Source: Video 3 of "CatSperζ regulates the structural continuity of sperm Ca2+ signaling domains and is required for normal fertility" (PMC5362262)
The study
The authors examine CatSper, a calcium channel of the sperm tail, and the protein CatSper zeta (gene CatSperz, also called Tex40). They made mice lacking CatSperz and studied their sperm and male fertility.

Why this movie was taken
It is part of the comparison of tail beating in the two genotypes. Sperm from the epididymis were incubated for 90 min in HTF medium, which induces capacitation (the maturation sperm need before they can fertilise), then tethered to a fibronectin-coated glass-bottom dish and filmed at 37°C. Two panels side by side: A, left, labelled Zeta (+/-), heterozygous control; B, right, labelled Zeta (-/-), null. Images are greyscale and no fluorescent marker is mentioned. The caption gives 100 fps (1/2 speed) and 1 s movies; the methods describe waveform recording at 200 fps. The file has 274 frames, about 135 distinct, so many are repeats. No clock or scale bar is visible in the frames supplied.

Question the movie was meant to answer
How do tethered, capacitated sperm of each genotype move, and is there any difference between them?

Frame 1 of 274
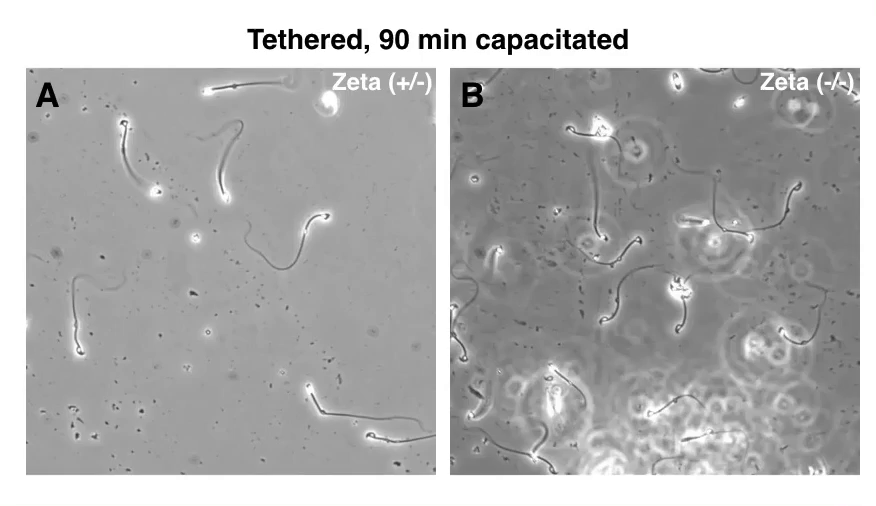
These are mouse sperm held by their heads on fibronectin so that each flagellum can beat in place. Behind the hooked head, the thicker midpiece carries the mitochondria, and the long, tapering principal piece houses CatSper. Dynein motors slide the microtubule doublets of the axoneme, and restraint of that sliding turns it into bends that travel toward the tip. From other work, capacitation raises bicarbonate-driven cAMP/PKA signalling and internal pH. CatSper then opens, and the calcium that enters shifts the beat toward hyperactivation, with deep, asymmetric bends that help sperm detach from the oviduct and penetrate the egg's coat. The experiment asks whether the flagellum can still produce and propagate such bends without CatSper zeta.

After 90 min of capacitation, flagella of both genotypes are bent. One control cell bends at the midpiece and again, in a wide U, along the principal piece, while others fold sharply further down the tail or stay nearly straight. Several null tails also curve, some strongly, so losing zeta has not left them uniformly straight. A single instant cannot separate an active wave from a fixed curve, nor show beat frequency or stiffness. The null field is also more crowded, with clumped cells that could hinder beating, so isolated tethered cells will give the fairest comparison.

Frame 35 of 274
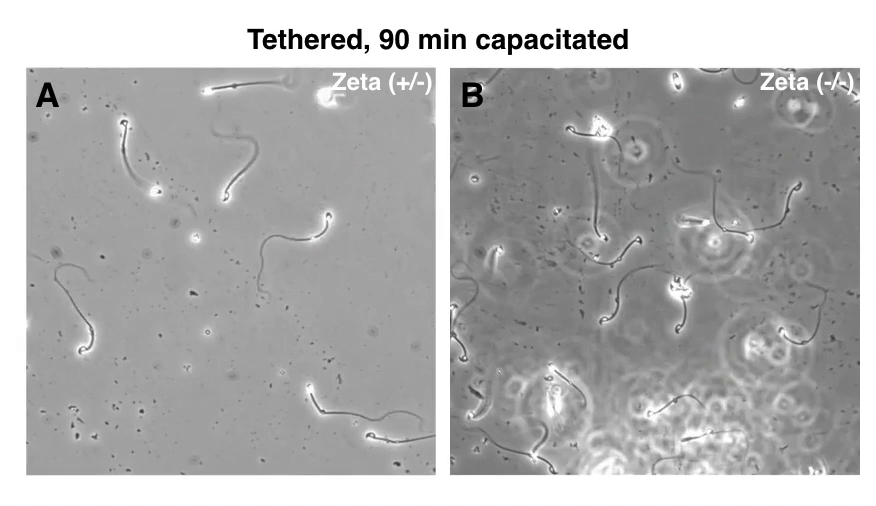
The control sperm's axonemes are actively bending, and along most of the tail. Both panels hold their first image for most of this interval, and the control runs only over its last five frames, yet each of its three strongly beating midpieces has already reversed its curve. Since only the tethered heads anchor these cells, dyneins pulling alternately on opposite sides of the axoneme probably drive the change. The cell with the wide U turns a midpiece bend of about 60° into one of about 50° the other way, its principal piece now arches oppositely, and its head has pivoted on its attachment. A neighbour's nearly straight midpiece now curls by about 70° behind the head, and a third has rounded out its distal fold. So the control midpiece is flexible, despite its mitochondrial sheath and outer dense fibres.

Not every control cell behaves this way: one keeps its angled midpiece and undulates only distally, while three others barely move, perhaps dead or stuck along their length.

The null cells show no change, but this is not yet evidence of paralysis, because their recording may still be held. Five successive control frames are also too few to give a beat frequency or establish hyperactivation.

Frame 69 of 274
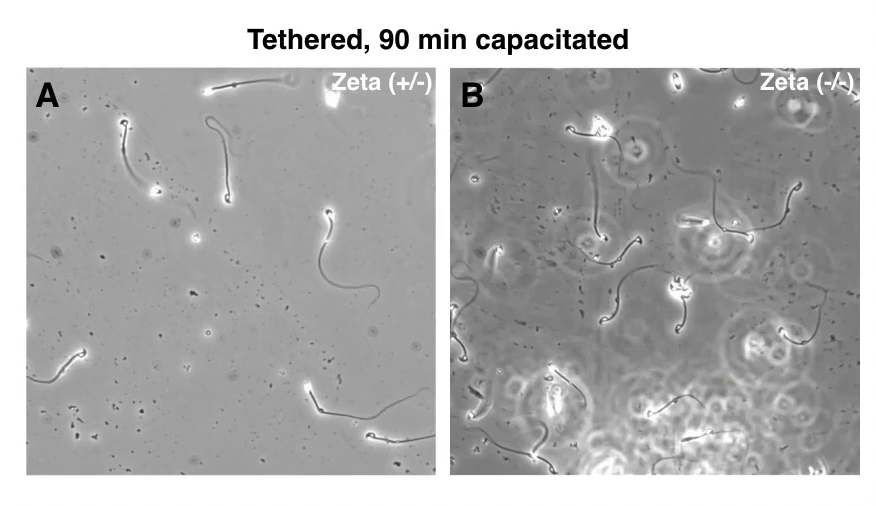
The control flagella beat in a regular cycle, sending bends from base to tip, so the shape changes seen earlier belong to a travelling wave. In the cell that had the wide arch, the midpiece flips from roughly 75° of bend on one side to as much on the other and back about every six frames, and each bend then moves down the principal piece while an opposite arc forms behind it. This fits dynein activity switching between the two sides of the axoneme. Its upper neighbour keeps a similar rhythm but sweeps partly out of focus before returning with a nearly straight midpiece and a tight distal hairpin, so its beat is three-dimensional.

The cell nearest the edge cycles slightly faster, about every five frames, and pivots through about a right angle around its head. In other work, tethered human sperm revolve around the tether when the two halves of their beat are unequal (PMC5680276), so this slow turn may report an asymmetric beat. Such deep bends are compatible with hyperactivation, but do not measure calcium entry.

The null panel remains identical, even its out-of-focus material, so it is probably still a held image and says nothing yet about null motility.

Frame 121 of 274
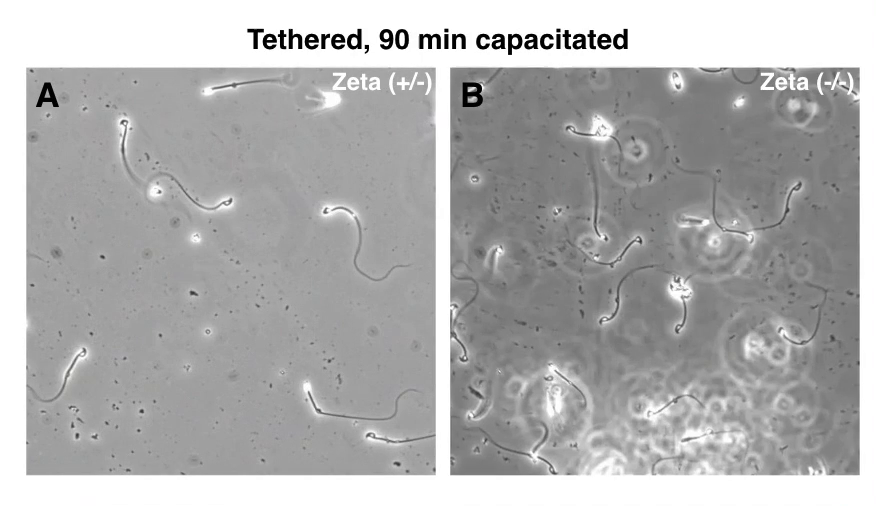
The control flagella complete about four more cycles of beating, with bends still forming near the head and travelling to the tip. In the isolated cell, an arch in the proximal principal piece moves distally and sharpens into a corner. The midpiece then curls strongly behind the head while an opposite bend occupies the tail, as expected if dynein activity alternates across the axoneme. Its upper neighbour opens its distal hairpin and swings its whole tail through roughly a right angle about the tethered head, its midpiece still reversing about every six frames. If the 60 frames of control motion are the caption's 1 s, this is about 10 beats per second.

Flexible midpieces and large sweeps fit a hyperactivated-like beat, although heterogeneity persists: the cell with the angled midpiece keeps that angle and undulates only distally, probably because its proximal flagellum is stiff or stuck.

By frame 91 all control cells stop at once and then stay identical, which indicates a held final frame rather than loss of ATP or calcium-induced arrest. The null panel has not yet visibly moved, so the genotypes still cannot be compared.

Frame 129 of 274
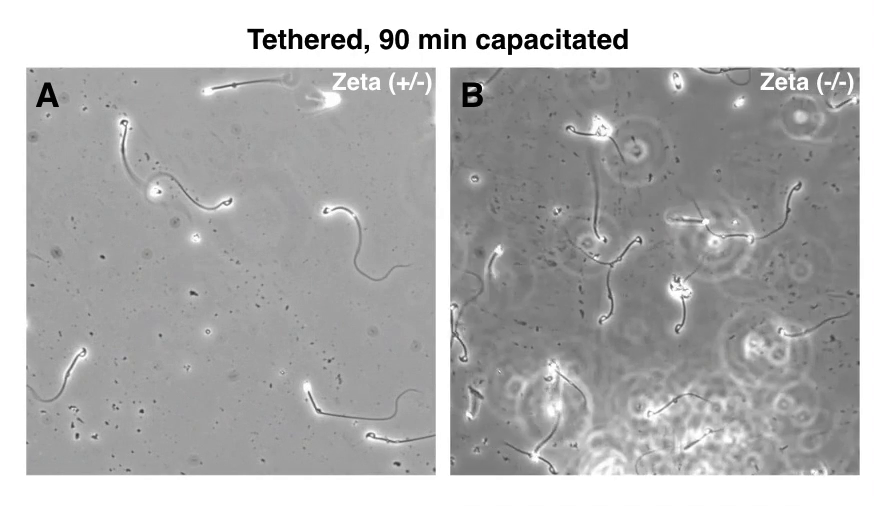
The null sperm are motile: now that their recording runs, several flagella bend and sweep, which confirms that their earlier stillness was a hold rather than paralysis. Dynein-driven sliding and its conversion into bending therefore still work without CatSper zeta. What is missing is the rapid reversal of the midpiece. A control midpiece would flip both ways within this interval, whereas the clearest null midpieces stay curved on the side where they began.

In the central null cell, the arched principal piece swings across until it points nearly straight away from the head and meets a neighbour's tail, while the midpiece turns only about 25° and keeps its curve. A third cell keeps its midpiece almost fixed while its distal tail moves. Another, near the panel's edge, swings partly out of focus, so its beat is also three-dimensional.

The cell beside the rounded debris warns against calling this simple rigidity. Its midpiece starts bent by more than 60°, its tail hooks and opens above that bend, and only then does the whole flagellum straighten. A null midpiece can therefore bend deeply. Some null cells stay still, perhaps stuck or dead, and the control remains held.

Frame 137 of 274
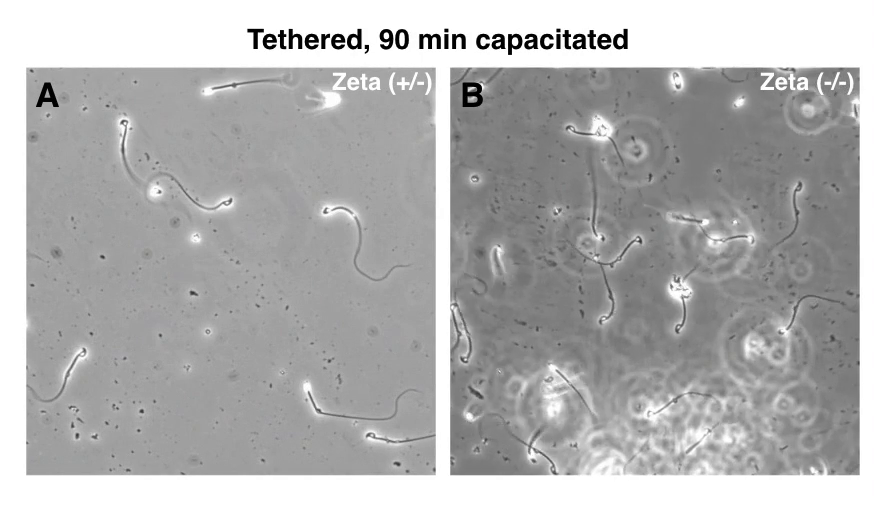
The null sperm beat rhythmically, so without CatSper zeta the axoneme can still cycle its dyneins. At the panel's edge, a thin distal tail forms a hook, unrolls it and re-forms it about six frames later, close to the control cycle. The distal axoneme therefore keeps a normal tempo that the midpieces do not follow. Nearby, a cell tilted out of the focal plane swings to one side and returns, so it too has completed roughly one sweep.

The edge cells' midpieces shift little while a tail whips, and the central cell's midpiece hardly turns and stays curved to the same side. Beside the rounded debris, the cell bends again: its proximal flagellum swings upward by about 50° as a nearly straight rod, and the tail turns sharply beyond it. This looks like a stiff segment pivoting at its tether, unlike the control midpieces, which curl and reverse.

This strengthens the hint of restricted proximal bending. Altered CatSper signalling is a likely cause, but not measured here. In other work, loss of the zeta-containing subcomplex fragments the channel rows without removing the channel (PMC9205950), so some calcium entry may persist. Out-of-focus cells cannot be judged, and several cells, including clumped ones, remain still.

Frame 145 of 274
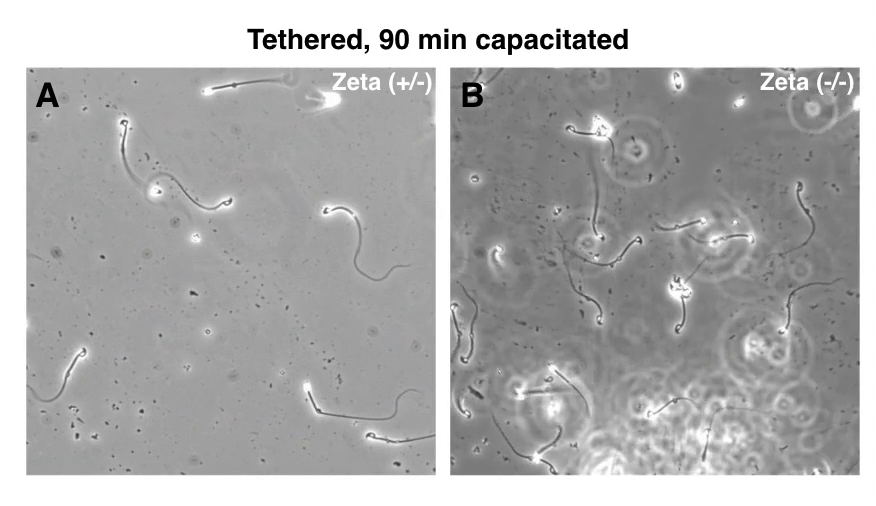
The null flagella keep beating, and the midpiece of the central cell now swings as well as its tail. It leans over by about 50° around the tethered head but keeps its curve on the same side throughout, longer than a full control cycle. A corner near its junction with the principal piece opens as the tail sweeps away and straightens. The dyneins therefore generate enough force to turn the proximal flagellum, but without reversing its bend.

The cells near the panel's edge qualify this pattern: one midpiece separates from its neighbour and bows gently, so the proximal flagellum is not completely rigid, while its distal tail hooks again. On the opposite side, another cell shifts its midpiece by about 20° and curves its tail back. Beside the rounded debris, the proximal segment stands upright and nearly straight, with the tail held folded to one side beyond it for the whole interval.

Restricted midpiece bending remains likely, perhaps through altered calcium signalling, but tilt into and out of focus limits the comparison. The control is still held.

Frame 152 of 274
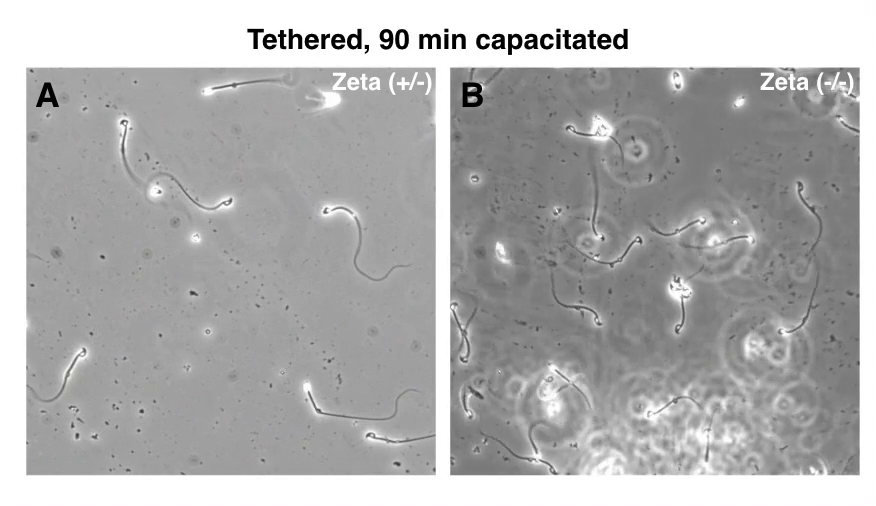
One null flagellum now reverses its bend, so dynein activity can still alternate across the axoneme without CatSper zeta, but it does so late. Beside the rounded debris, the tail has been folded to one side for nearly twenty frames, about three control cycles. The proximal flagellum now swings from upright to leaning about its tethered head, its midpiece bends by about 60°, and the bend beyond it flips to the opposite side, carrying the tail upright. The central cell's midpiece leans over by another 25°, always curved to the same side, and the corner near the principal piece re-forms on the side it occupied before. This is a one-sided bend carried round by a slow pivot rather than a repeating two-sided beat.

At the lower edge, one flagellum tilts out of focus as a nearly straight rod, returns upright with its distal part hooked, and then bows slightly. In the edge pair, a tail hooks over and its flagellum then crosses its neighbour.

Slow reversal near the head with faster bending distally suggests a restricted midpiece, though out-of-plane rotation can make a curve look straight and several null cells stay still. The control remains held.

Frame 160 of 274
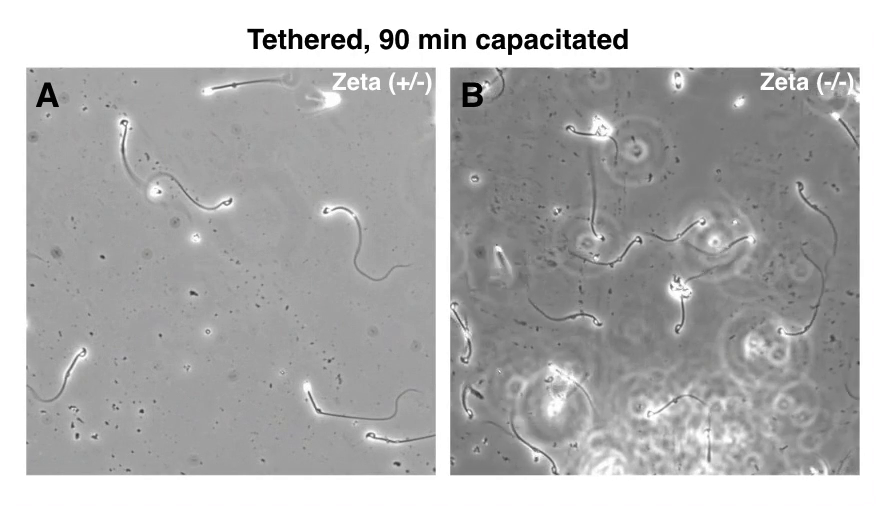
The null flagella keep moving, with distal bends forming and travelling tipward, so the axoneme sustains activity without CatSper zeta. In the central cell, the sharp corner near the midpiece–principal piece junction opens as the tail swings from upright to a long slant. The midpiece turns and stays slightly arched opposite to the tail, giving a shallow S. Its bend of about 20–35° is much gentler than the control midpieces' curl and does not change side.

The lower-edge flagellum straightens from its hooked form, then leans over its tether; its proximal part bows while the tail arcs the other way. In the facing pair, the two tails move past each other while the upper midpiece turns only about 10° and the lower, beside the rounded debris, tilts slightly. That lower midpiece is not straight: it holds a bend of about 50–70° for the whole interval, whereas a control keeps such a bend for about three frames. The null defect is therefore better described as a bend that fails to move on than as a rod that cannot bend.

An out-of-focus cell changes rapidly between rod and curve, probably rotating in three dimensions, so its curvature cannot be judged. The control remains held.

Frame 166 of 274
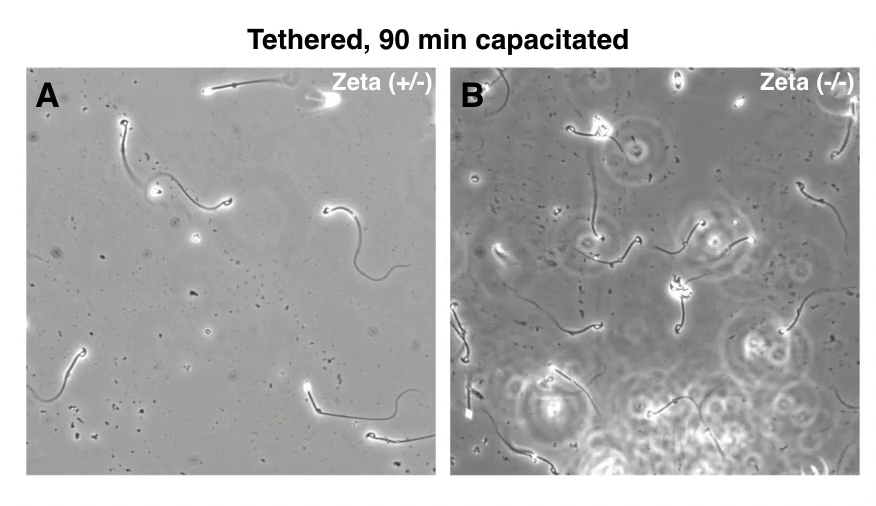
The null sperm include one that briefly reverses its midpiece, so proximal dynein activity can still alternate, though rarely. The central cell's midpiece begins slightly arched, flattens until it is almost straight, then bows weakly the opposite way, by under 30°, leaving a corner near its junction with the principal piece while the tail sweeps across into a long slant. This is the first change of side in that cell since its recording began, whereas a control midpiece changes side about every three frames.

In the facing pair, both midpieces pivot. The upper turns by about 20° while keeping a shallow curve. The lower gives up the deep bend it had held and rises about 40° about its tether, nearly straight, as its tail swings from upright to the other side. Its bend is thus released as a slow second reversal of the tail, not lost to paralysis.

An edge cell turns from a gentle curve into a short, bright rod, probably by tilting out of focus, so its straightness says nothing about stiffness. Several neighbours remain still and the control is held. Restricted proximal bending remains plausible, but its link to calcium is inferred.

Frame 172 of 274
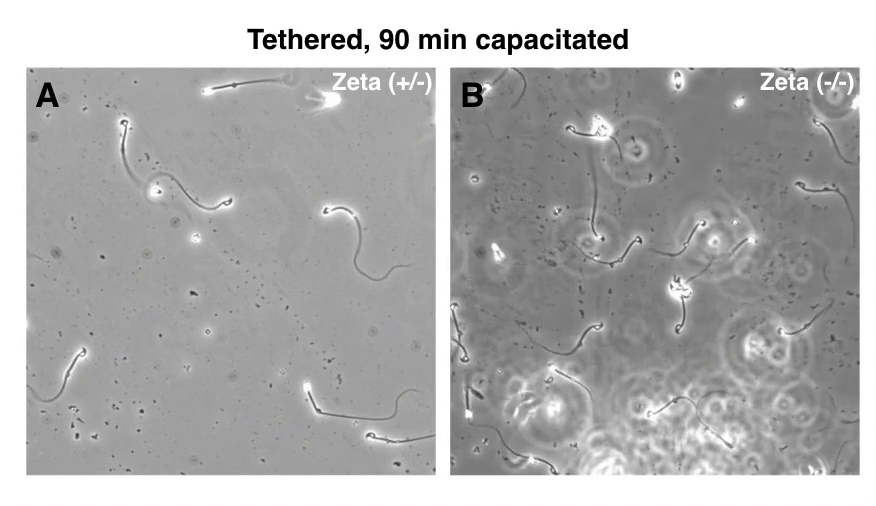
The null sperm continue their beat, and the facing pair show the flagellum working as two linked parts. In the upper cell, the midpiece turns another 25° or so about its tethered head until it lies almost crosswise, keeping only a shallow curve, while the tail swings down and a rounded corner forms near the midpiece–principal piece junction, on the same side as before. Its lower partner tips its midpiece the opposite way and bends it again as its tail rises upright and then leans over. The central cell's midpiece tilts more steeply and returns to its usual side after the brief reversal, while its tail curves back up. Dyneins therefore still turn the proximal flagellum, but its bends rarely change side, probably because something restricts the midpiece or its dyneins from switching.

At the upper edge, one sperm's head itself sweeps through a wide arc and briefly blurs. That cell is not held firmly by its head, so its motion cannot be compared with the tethered waveforms. The control remains held.

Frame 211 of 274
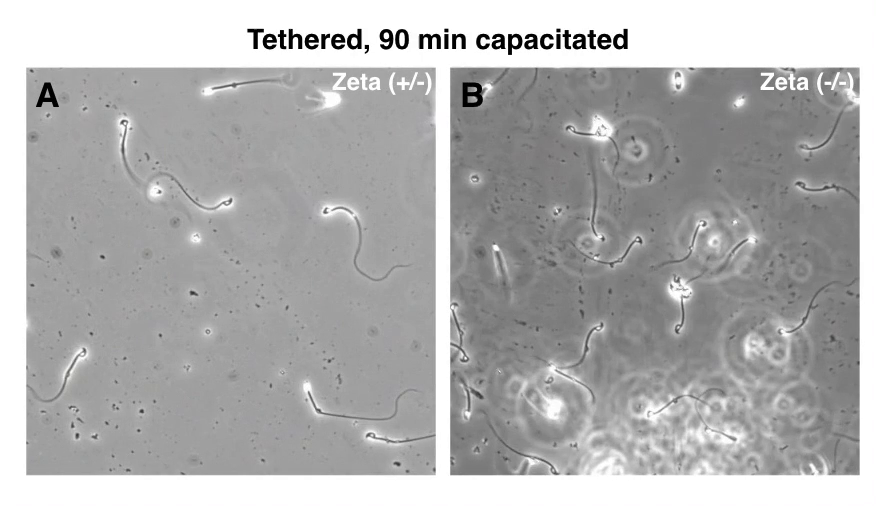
The null sperm complete a last stretch of beating, about ten frames, with the sharpest bends again beyond the midpiece. In the upper cell of the facing pair, the midpiece stays almost crosswise while its tail sweeps from a drooping curve toward a nearly straight line. Its partner's slanting tail swings outward, leaving an S-shaped flagellum with a corner near the midpiece–principal piece junction. The central midpiece steepens, keeping only a shallow curve, as the junction bend sharpens.

The loose sperm at the upper edge swings its head to the other end of its arc, so it is probably held by its tail.

By frame 181 all null cells stop together, out-of-focus material included, indicating a held image. The two recordings are equally long, so they can now be compared: each of three active controls reversed its midpiece about 17–25 times, while four traceable null cells did so six times at most, two of them never, as they slowly pivoted by about 50–180°. In other work, sperm lacking CatSper still activate but fail to hyperactivate (PMC2729922), and sperm lacking the zeta-containing subcomplex have a stiff proximal flagellum and move like a propeller-driven rod (PMC9205950). Reduced calcium entry could explain this, but is not measured here.

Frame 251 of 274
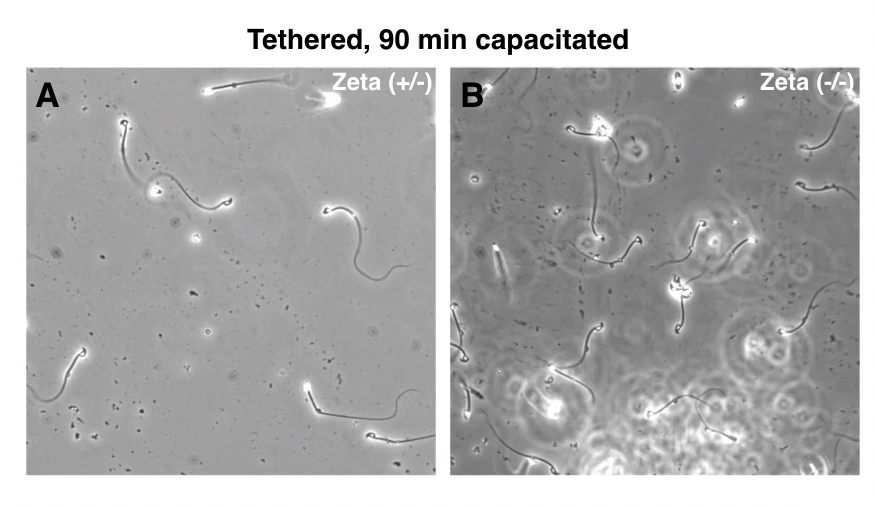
Neither genotype changes over this interval: every flagellum in both panels keeps its exact pose, including the cells that were beating strongly before the recordings ended. Both are held on their last images, so this stillness says nothing about ATP, calcium or the state of the axoneme, and it adds no new evidence on the genotype difference.

The held poses fit the earlier reading, with the isolated control midpiece arched behind its head while several null midpieces lie straighter, with their bends further along the tail. However, each is only one phase of a beat, so the comparison rests on the moving stretches. Those showed that dynein-driven beating persists without CatSper zeta, and that null midpieces rarely reverse their bends. Calcium entry remains unmeasured.

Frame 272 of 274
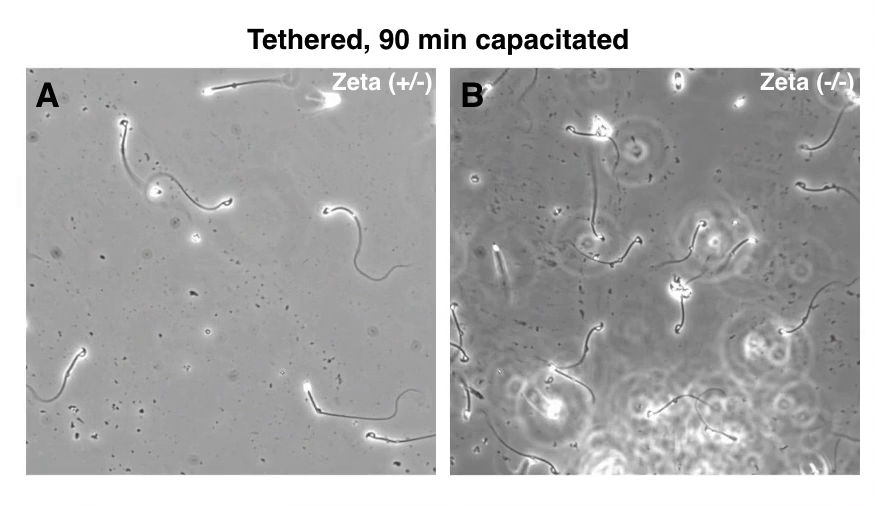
The sperm of both genotypes show no further movement: every flagellum keeps its pose because both recordings are still held, so this adds nothing about dynein activity, ATP or calcium.

The held null cells do sharpen one earlier point. In several of them, the flagellum changes direction at a small swelling near the midpiece–principal piece junction, with a nearly straight or gently bowed midpiece ahead of it. The swelling is probably a retained cytoplasmic droplet, though attached debris is possible, and it could add to the corner seen there during beating. An active control with a slight thickening at the same place still flexed its midpiece freely, so a swelling alone need not restrict bending. The corner is therefore weak evidence for a stiff midpiece; the rarity of midpiece reversal through the moving stretches is better evidence.

Overall, sperm without CatSper zeta still beat, and distally at a tempo near the control's, but their midpieces seldom reverse. Altered CatSper calcium signalling would explain this, but only the waveform is seen here, in few cells.

